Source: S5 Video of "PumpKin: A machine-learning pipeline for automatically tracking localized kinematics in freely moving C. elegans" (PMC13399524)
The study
The authors build software to measure pharyngeal pumping (feeding movements of the grinder, a structure in the pharynx) in freely moving, unlabelled C. elegans. One trained object detector (Faster R-CNN) looks for the pharyngeal bulb, the part of the pharynx containing the grinder; its position is used to crop the video before a second detector looks for the grinder.

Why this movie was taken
It is an example of the first, bulb-detection step in a single moving day 1 adult on agar. Brightfield stereomicroscope view, one panel, no fluorescence. The thin cyan box is drawn by the software and marks where the detector places the pharyngeal bulb. The strain (wild-type N2 or eat-2 mutant) and prior feeding are not stated for this clip. Recordings in the study were about 30 s at 22 frames per second, 3840 x 2160 pixels, 6.3x magnification; this file is smaller, and about half its frames are repeats. The plate was moved by hand when a worm travelled far, so the background may shift. No clock or scale bar.

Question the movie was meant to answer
Where does the detector place its box, relative to the worm's body, as the animal moves?

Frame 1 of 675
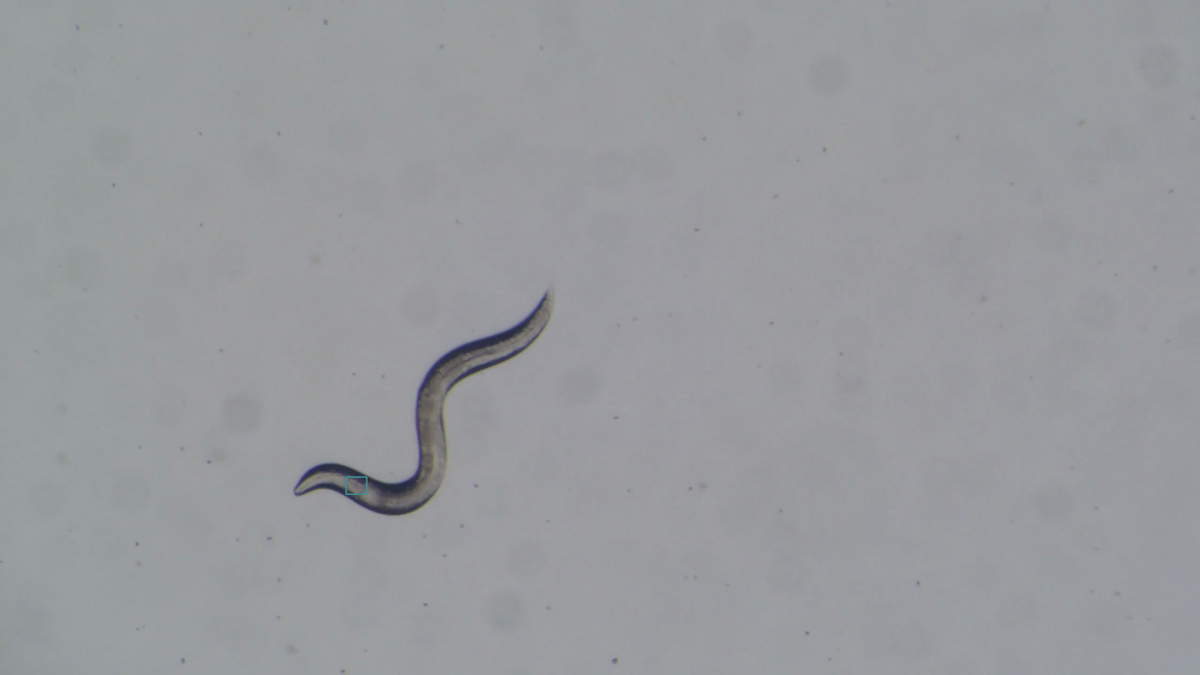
The animal is a single adult C. elegans, whose pharynx, a muscular tube in the head, works as its feeding pump. In general, the corpus and anterior isthmus contract to draw in bacteria, while muscles in the terminal bulb move the grinder, cuticular plates that crush food before it enters the intestine. On food, wild type pumps several times per second; eat-2 mutants, which lack a subunit of the pharyngeal nicotinic receptor that responds to MC motor neurons, pump much more slowly. Crawling uses a separate system, in which body-wall muscles contract on alternating dorsal and ventral sides, so the bulb is carried through every head swing. The test is whether a detector can stay on it.

Here the worm holds an S-shaped posture, with alternating bends from head to tail typical of crawling on agar, though one frame cannot show direction or speed. The box sits across the body roughly one-sixth of its length behind the blunter tip, about where the terminal bulb should lie, making that end the head; the opposite end thins into a whip-like tail. Darker, granular mid-body contents are probably intestine. The grinder is not resolved at this scale, so pumping cannot be judged, and no bacterial lawn is evident.

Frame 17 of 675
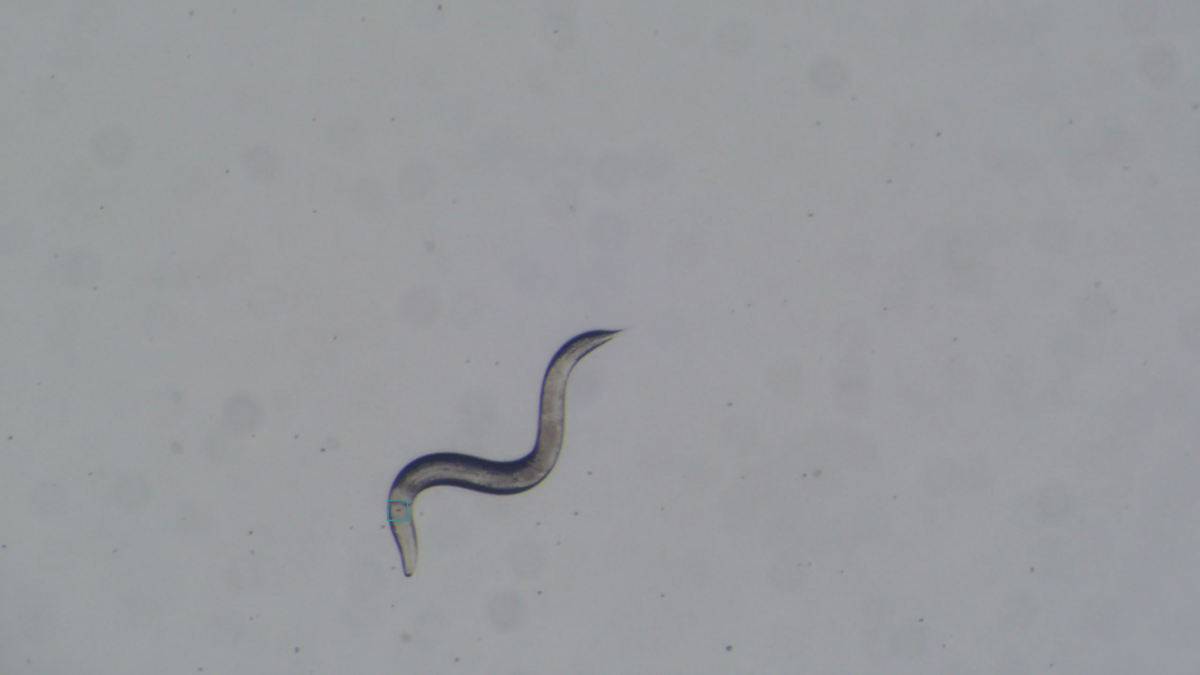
The worm is crawling forward, sending bends from head to tail. The head curls sharply to one side, then straightens beyond the bend as the bulb passes through it, leaving the bend just behind the bulb. Allowing for the plate shift, the nose reaches new ground, the mid-body bend stays nearly fixed on the agar, and the tail advances by roughly a seventh of a body length. The body thus slides through its own curves with little slip.

In other work, cholinergic B-type motor neurons drive forward crawling, contracting muscle on the inside of each bend while GABAergic neurons relax the opposite side; stretch sensing helps pass the bend backward.

The box stays about one-sixth of the way back, between the pale pharyngeal region and darker intestine, despite the bulb's turn. A dark spot inside it is probably the grinder, so my earlier "not resolved" was too strong, but its changing contrast does not establish pumping.

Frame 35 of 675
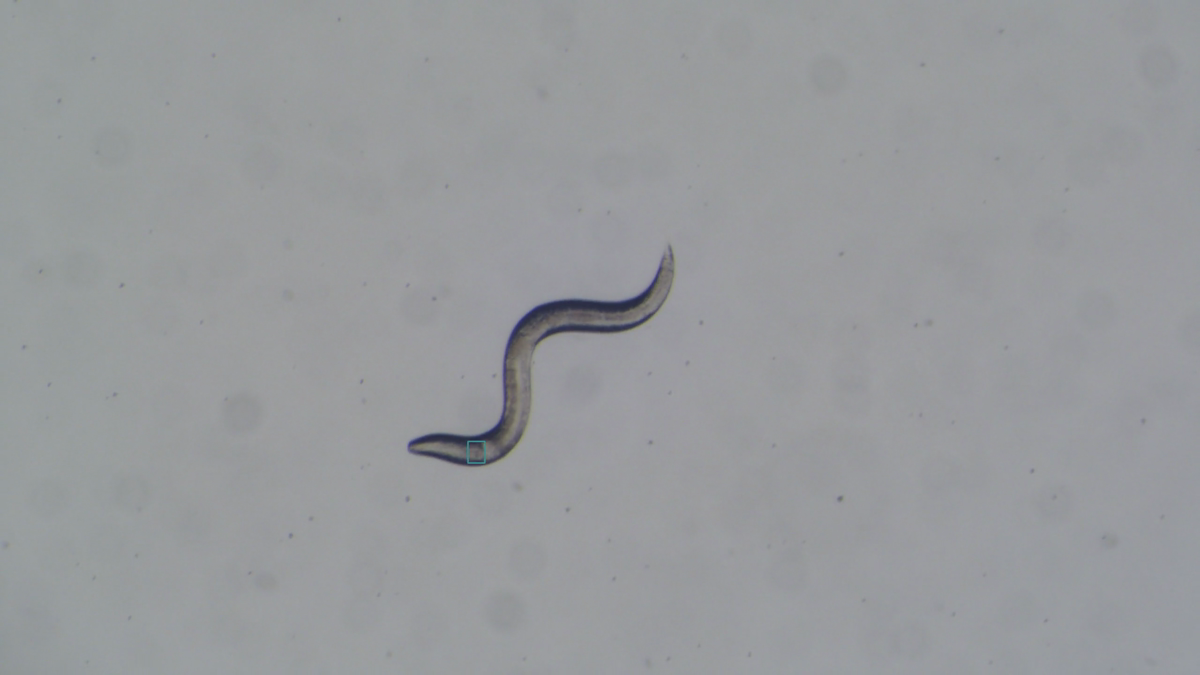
The worm completes the opposite half of its head swing and keeps crawling forward. The nose curls to the other side first, and the new bend deepens as it passes backward. The bulb is then carried around it and ends just ahead of the bend, with the head nearly straight again. Relative to the agar, the older bend that lay just behind the bulb stays almost fixed while about a quarter of the body length slides through it, so it now sits near mid-body. The tail follows the path laid down by the front.

This fits a left-right alternation of the head's motor circuits, with each bend handed to the body's B-type neurons.

The box returns to the same level, about one-sixth of the way back, but disappears briefly as the bulb rounds the bend. The bulb remains in view, so this is a missed detection, probably because bending or body tilt blurs the grinder's contrast. Pumping still cannot be judged.

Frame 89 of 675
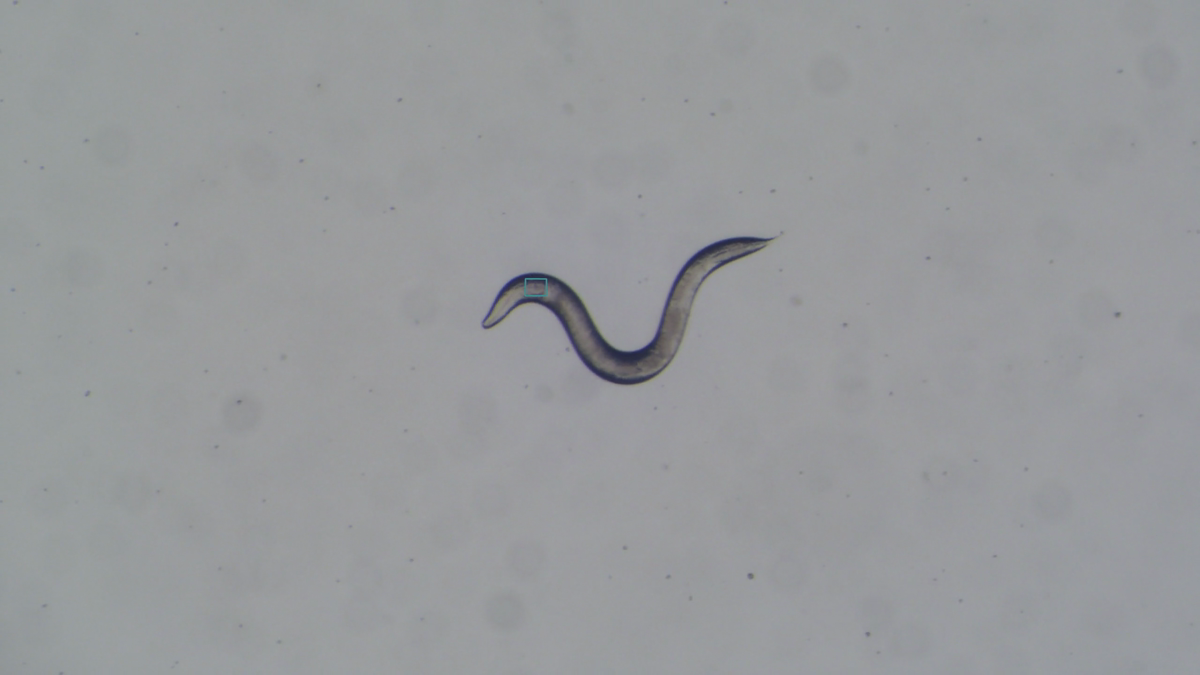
The worm keeps crawling forward, but one head swing is stronger than its neighbours and redirects the track. The nose curls to one side, then the other, then back, and each bend passes toward the tail with no reversal. The second bend deepens around and behind the bulb, turning the head by well over a right angle. It then survives as the deep U now at mid-body, while the bend that lay just behind the bulb in the previous frame has passed into the tail region.

A deeper bend on one side is how worms steer gradually. In other work, head motor neurons such as SMD and SMB shape the size of these swings, so they are probably biased here. The head never folds back toward the tail, so this is not an omega turn.

The box stays on the bulb through all three half-swings, including sharp bends, so bending alone does not explain the earlier missed detection. The dark spot inside it, probably the grinder, again gives no readable pumping rhythm.

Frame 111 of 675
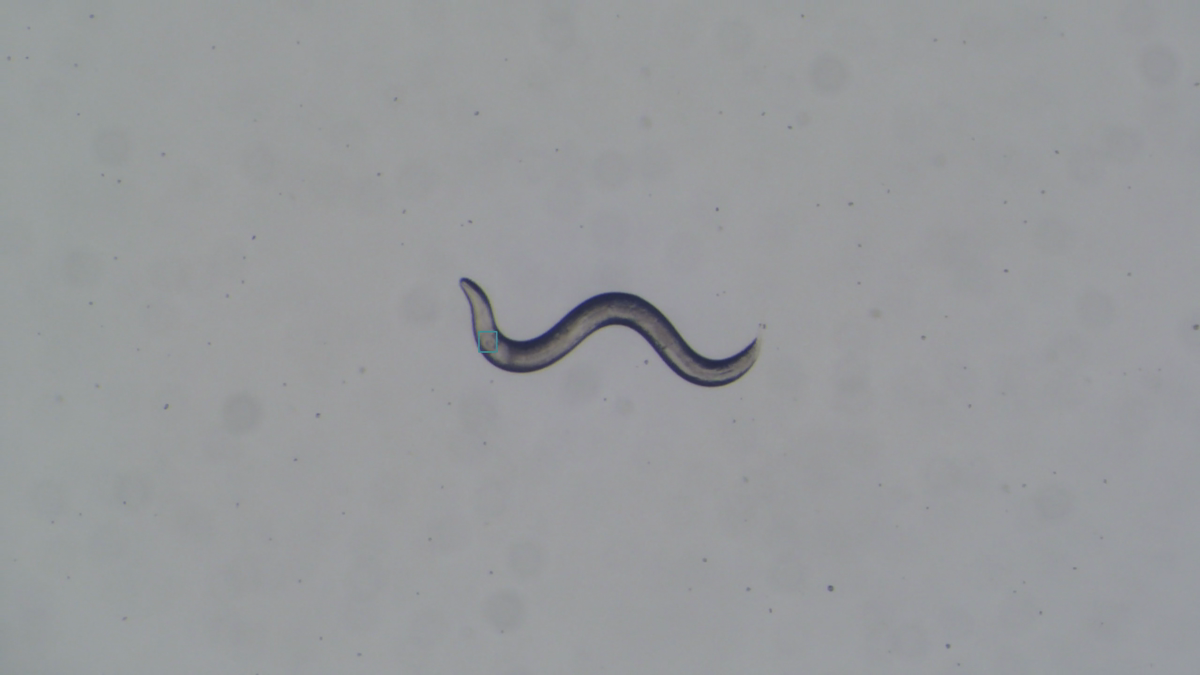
The worm crawls forward through another half head swing and bends again toward the same side as the earlier steering bend. The head straightens beyond the old bend, then the nose leads a new curl that deepens around the bulb. The bulb ends just ahead of that bend, with the head turned by more than a right angle from the body behind it and the nose already starting the opposite swing.

Relative to the agar, the bend that held the bulb and the deep U behind it barely move, while about a third of the body length slides through them. They now lie at mid-body and near the tail. The new bend is sharper than the mid-body bend on the opposite side, which supports a continuing bias in the head motor circuit, although one more swing cannot establish a sustained turn.

The box follows the bulb throughout. It is wide in some frames and tall in others while the bulb points in much the same direction, so its shape does not report the bulb's orientation or pumping.

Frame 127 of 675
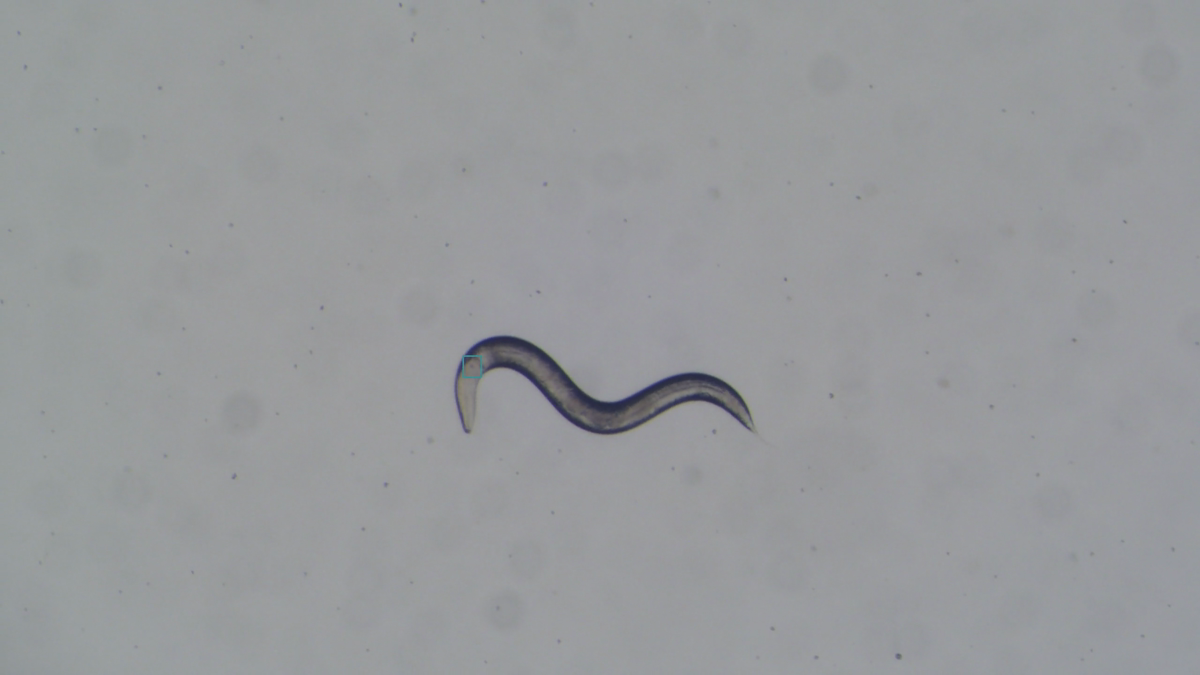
The worm completes the opposite half of its head swing and keeps crawling forward. The nose curls first, then the bend deepens backward until the bulb passes around it, leaving the head turned by well over a right angle from the neck behind it. This swing is at least as strong as the last one but to the other side, so it weakens my suggestion of a continuing one-sided bias and fits large alternating swings better.

The older bends shift only a little on the agar while nearly a quarter of the body length slides through them, and the rearmost runs out at the tail.

Half-swings have each taken roughly 16 to 22 frames, suggesting a fairly steady rhythm. In other work, GABAergic RME neurons shape head-bend size (PMC4854516); whether they do so here is not visible.

The box holds the bulb around the curve. It is briefly at its tallest just after the bulb lies fully sideways, so its proportions again say little about orientation. Pumping remains unreadable.

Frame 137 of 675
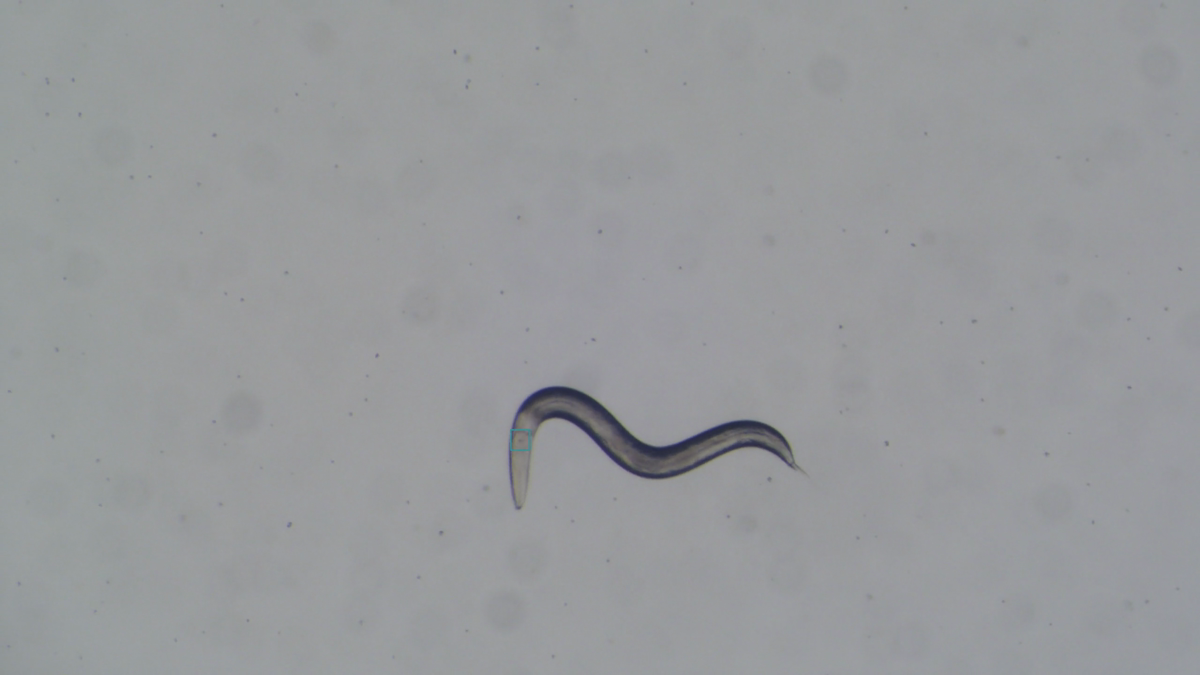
The worm stops crawling forward and begins to back up, the first reversal seen here. At first the bulb and tail still advance, and the nose curls toward the inside of the neck bend, then flicks to the opposite side. This nose cast takes only a few frames and never becomes a full head swing, so the steady rhythm I noted earlier breaks. The head then straightens as bulb and tail slide back by roughly 4–5% of body length, while the neck bend stays nearly fixed on the agar. The body is retracing its own track.

In other work, AVA command interneurons and A-type motor neurons drive backing, and RIM can release tyramine that suppresses head movements through the LGC-55 channel (PMC4562599). The straight head might reflect this, but the retreat is too brief to tell.

The box stays on the bulb through the switch. Its proportions change although the bulb's orientation barely does, probably variation in the detector itself. Pumping remains unreadable.

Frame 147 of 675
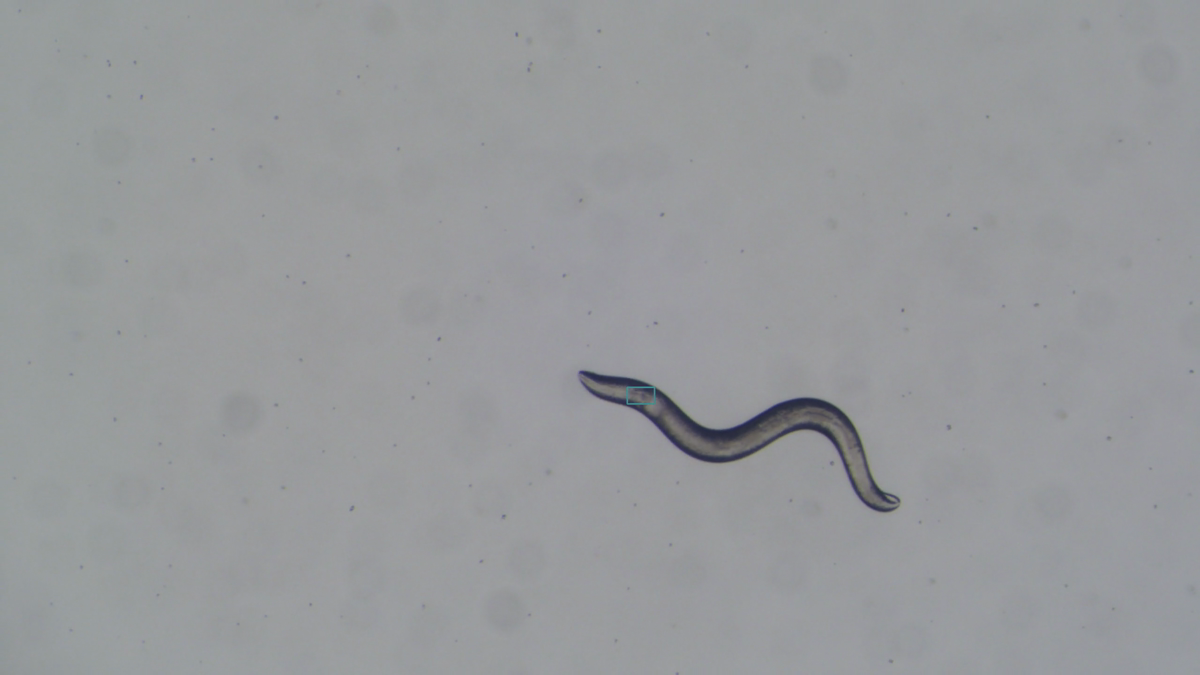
The worm now makes a clear reversal, backing by about a fifth of its body length within roughly half a second, then slowing almost to a stop. Relative to the agar, the mid-body and rear bends barely move as the body slides backward through them. The bends therefore shift headward along the body, as expected if A-type motor neurons are driving a tail-to-head wave.

The bulb retraces the neck bend and ends just behind it. The head opens out of that bend without swinging widely, which fits the suppression suggested earlier but could also come from being pulled backward. Once backing slows, the nose tilts slightly away from its old track. The leading tail enters new agar and its thin tip folds back, probably bent passively by friction.

The box vanishes briefly as the bulb rounds the bend, a second miss at that stage, then recovers the bulb. Pumping remains unreadable.

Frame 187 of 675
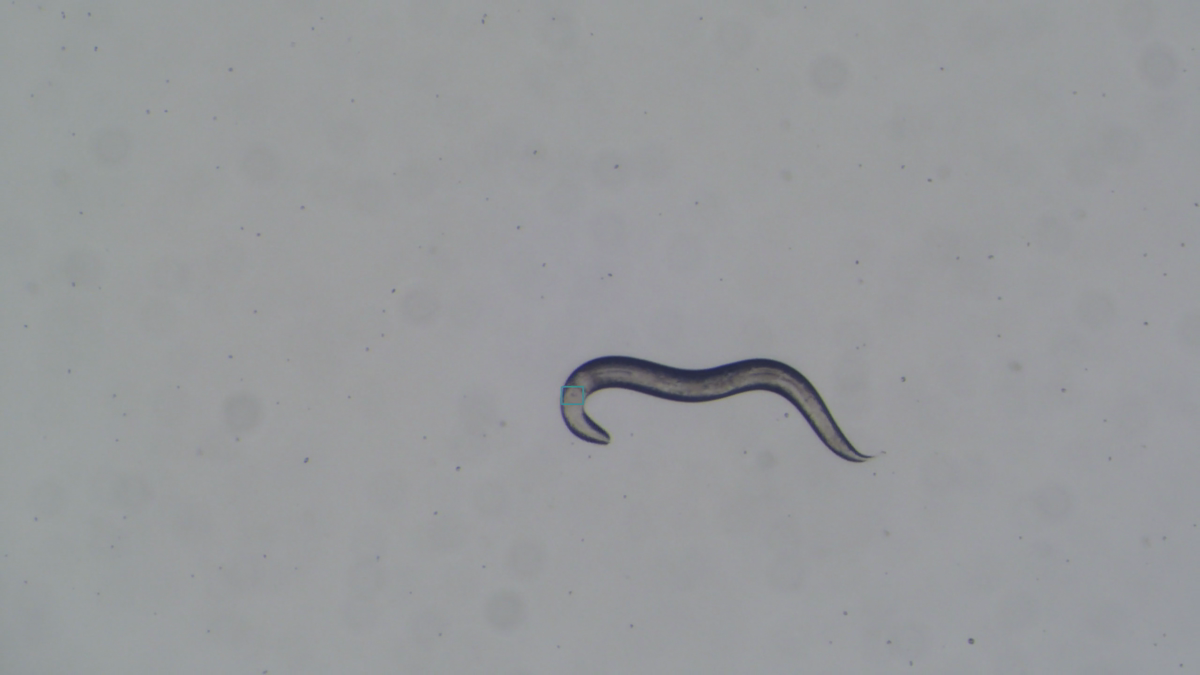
The worm finishes a two-stage reversal, then goes forward into a deep turn. The near-stop I noted was only a pause: the nose casts to one side over a nearly still body, then the head straightens as the body slides back by roughly another fifth of its length, tail leading. The head swings in the pause but straightens during backing, supporting tyramine-linked suppression, although passive pulling remains possible.

Backing then stops, the nose curls to the side opposite its cast, and forward crawling resumes. The bulb rounds the new bend, and the nose now points partly tailward. Relative to the agar, most of the body behind reoccupies its pre-retreat track while the head leaves it. The new bend lies on the same side as the neck bend before the retreat, and the tail-to-bulb axis points within about 15 degrees of its earlier direction, so a lasting new heading is not yet shown. In other work, SMD and RIV neurons help produce post-reversal turns; this could be the start of an omega turn, but the head has not closed on the body.

The box stays on the bulb through the turn; pumping remains unreadable.

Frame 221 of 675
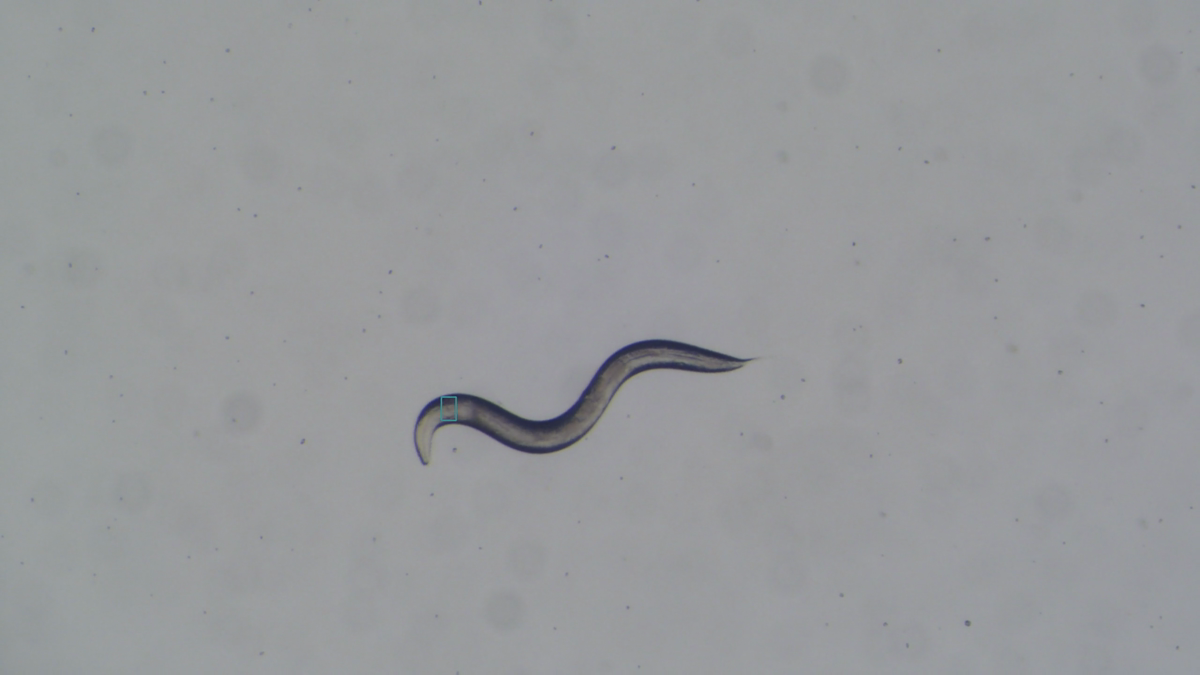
The worm abandons the deep curl and returns to ordinary forward crawling, so no omega turn follows. The head opens out without touching the body, the nose swings to the opposite side and then back, and each bend passes tailward around the bulb with no reversal. Successive swings are about 17 frames apart, so the earlier rhythm has returned, consistent with the forward circuit (in other work, AVB command interneurons and B-type neurons) replacing the backing circuit.

The neck bend of the last frame now lies in the rear third of the body, and the older rear bend has run out at the tail as nearly two-fifths of the body length slides past. That former neck bend drifts tailward on the agar by 10–15% of body length, suggesting some slip or reshaping.

The strong opposite swing largely cancels the turn: the tail-to-bulb axis rotates only about 20 degrees, so the reversal and deep curl have led to a small change of course.

The box follows the bulb through both swings; pumping remains unreadable.

